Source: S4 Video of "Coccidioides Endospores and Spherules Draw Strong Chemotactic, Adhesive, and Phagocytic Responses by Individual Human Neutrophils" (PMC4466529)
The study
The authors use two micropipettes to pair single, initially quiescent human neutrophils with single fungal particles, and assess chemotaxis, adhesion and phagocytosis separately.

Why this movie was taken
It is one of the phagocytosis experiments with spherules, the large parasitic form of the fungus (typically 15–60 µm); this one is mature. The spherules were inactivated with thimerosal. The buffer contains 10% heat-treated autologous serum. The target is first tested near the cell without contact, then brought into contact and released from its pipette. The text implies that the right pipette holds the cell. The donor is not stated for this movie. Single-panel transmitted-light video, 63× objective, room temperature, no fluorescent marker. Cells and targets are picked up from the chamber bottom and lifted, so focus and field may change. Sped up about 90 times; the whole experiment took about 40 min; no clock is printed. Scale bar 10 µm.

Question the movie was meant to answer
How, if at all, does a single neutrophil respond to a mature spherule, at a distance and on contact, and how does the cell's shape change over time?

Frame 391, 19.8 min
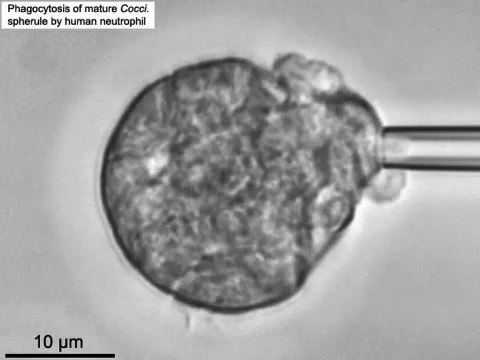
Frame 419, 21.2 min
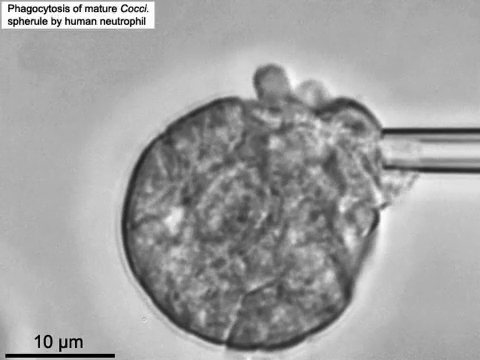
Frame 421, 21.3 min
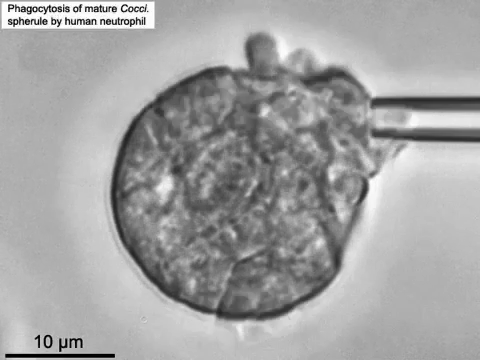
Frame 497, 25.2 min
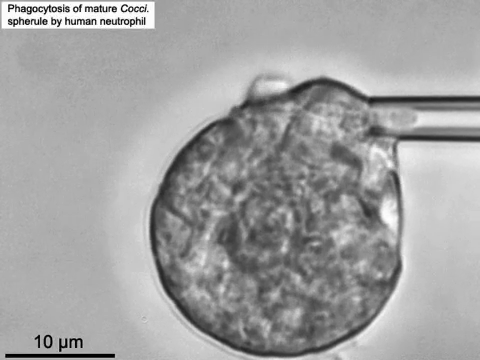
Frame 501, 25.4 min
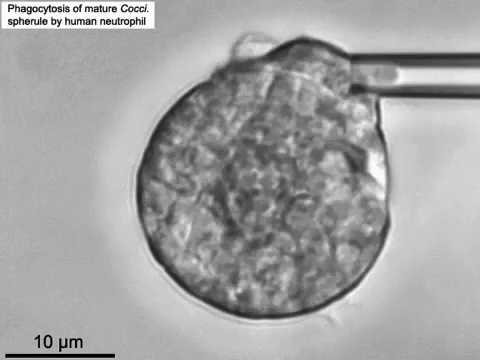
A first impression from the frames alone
The neutrophil slowly turns a particle far larger than itself, then turns it back. Seen: from 19.8 to about 27 min the free spherule rotates roughly 55-60° in one sense while the pipette is nearly still between repositionings. It then turns back, so the sense changes during continuous hold. Fine threads fixed to the far wall confirm this independently of the internal texture. By my rough reading of the contact sheets they go from about 16° on one side of straight down (19.8 min) to about 41° on the other (27.4 min), then to about 15° (40 min). Refocusing alone cannot move threads and wall notches together like this. Established: viscous resistance to such slow rotation is tiny compared with cortical forces, and in a conventional microscope gravity acts mainly along the optical axis, so it should not directly drive in-plane rotation. Inference: the turning reports a slowly changing asymmetry of tension or spreading across the cap. The dominant side switches near 27-28 min. An alternative is that the cap re-extends or relaxes after jamming at the pipette mouth.

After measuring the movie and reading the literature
Cell and spherule swing together, then half back
In one recorded encounter, a fungal spherule about 24 µm wide and the white blood cell gripping it swing about 57 degrees round the mouth of the holding pipette and then about half-way back, moving nearly as one unit; what drives the swing was not tested.

What is missing comes first: this is one cell and one spherule, the suction trace is not supplied, and there is no dead, passive or myosin-blocked cell. The cause of the movement is therefore untested.

A human neutrophil clinging to a mature Coccidioides spherule cannot swallow it and flattens into a cap. The first reader saw the spherule turn and turn back. It does. Tracking wall and texture from frame 391 to 789 gives a 57° counter-clockwise swing between 19.8 and 27.1 min, a plateau of about half a minute, and 29° of return by 40 min. A synthetic 7° rotation reads 7.0°; the spherule held in the left pipette drifts by at most 0.2°. The return is half, not full.

Including the pipette changes the picture. The direction from spherule centre to pipette mouth turns by the same angle as the spherule: r = 0.996, residual at most 2.3°. Cell and particle swing nearly as one piece about the mouth, rather than the cell spinning the particle within its grip. The match is not perfect: the cap margin shifts 12-15° on the spherule while sweeping 48° on screen, and before frame 391 the two angles differ by up to about 5°.

Uneven tension in the cell's neck is a plausible driver; the paper ascribes inward target motion to cortical tension. Several measurements speak against a purely cellular cause. The reversal starts within one or two kept frames of a refocus at 549, when a dark object also vanishes. The aspirated tongue lengthens from 1.3 to 4.4 µm with the swing and shortens late in the return, though it is flat for the first 18° of return. The lobe beneath the pipette reappears after the reversal. A spontaneous switch of the dominant side is not established.

Of four other movies opened, two could be tracked. S3 swings about 12° and returns, but angle and bearing end about 12° apart. S6 matches briefly, about 14° one-way, just after release. S5 could not be tracked; S2 was not analysed. Neither is a full repeat, so the near-rigid swivel is claimed for this event only.

Fig 5 shows this experiment but jumps from 434 to 1765 s; Figs 7 and 8 give no angle. Fig 9 and others were not opened. The nearest opened work beyond the source is an axisymmetric model. What is left as new is the angle record of one soft, held hinge, so I rate it low.

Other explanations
1. Cap tension turns the particle within the grip (first reader's wording, read literally). Against here: residual at most 2.3° over 57°. For: 12-15° margin shift, and the S3 mismatch. About 7% here; tension asymmetry at the neck stays inside the best explanation.
2. Operator causes (suction steps, refocus, stage motion). For: reversal within 1-2 kept frames of the 549 refocus and vanished object; tongue tracks the swing in 391-535 and 609-789. Against: smooth motion for minutes, no change of course at 421 or 499-501, tongue flat through 549-609. Trigger of reversal about 45%; whole cause about 25%. Untested: no pressure record.
3. Weight or background flow. Force sizes are my estimates (pN to tens of pN against nN), not measured; tilt not measured. About 8%.
4. Out-of-plane roll or focus artefact. Against: facet and threads move with texture; controls read true. For: low texture similarity at 547 and 641. About 4% as the main cause.
5. Jam at the pipette explains the plateau. For: spherule closest to the underside at 531-547. Against: the lip is already close from 489, yet about 25° more swing follows, and it stays close throughout the return. About 30%.

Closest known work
Nearest opened: PMC4466529 (source; passages and Figs 5, 7, 8). Same: pull-in and flattening, inward motion ascribed to cortical tension. New here: only the angle record (57° out, 29° back) and its match to tip bearing, in one event.
PMC3029235 (opened by word search): axisymmetric model of pipette-held neutrophil phagocytosis; cannot show a swivel.
PMC9822988 (opened by word search): C3b targets, single-cell/single-target method; no target rotation passage found.
PMC11596049 (opened by word search): capillary-fed bead clusters; no rotation passage found.
PMC8053999 (not opened, listing only): macrophages fold fungal hyphae; reorientation by bending.
PMC6549298 (not opened, listing only): frustrated phagocytosis of asbestos.
Searches covered titles and abstracts only, so a description inside another paper could be missed.

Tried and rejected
Tracking artefact: rejected by synthetic rotation and held-spherule control. Pipette repositioning: swing continues through 421 and 499-501. Spin under the cap: residual at most 2.3° here, but not rejected for S3. Underside lobe as trigger: appears after reversal. Tongue length as sole explanation: flat in 549-609 while the angle changes 18°. Jam at the lip: weakened, see rivals.
Failed: S5 fit; S6 after frame 60 (correlation down to 0.08); single-frame tongue misreads (such as 551), median-filtered. Frames 313-391: swings during operator moves, angle and bearing differing by up to about 5°. Splices were not tested beyond frame differences.

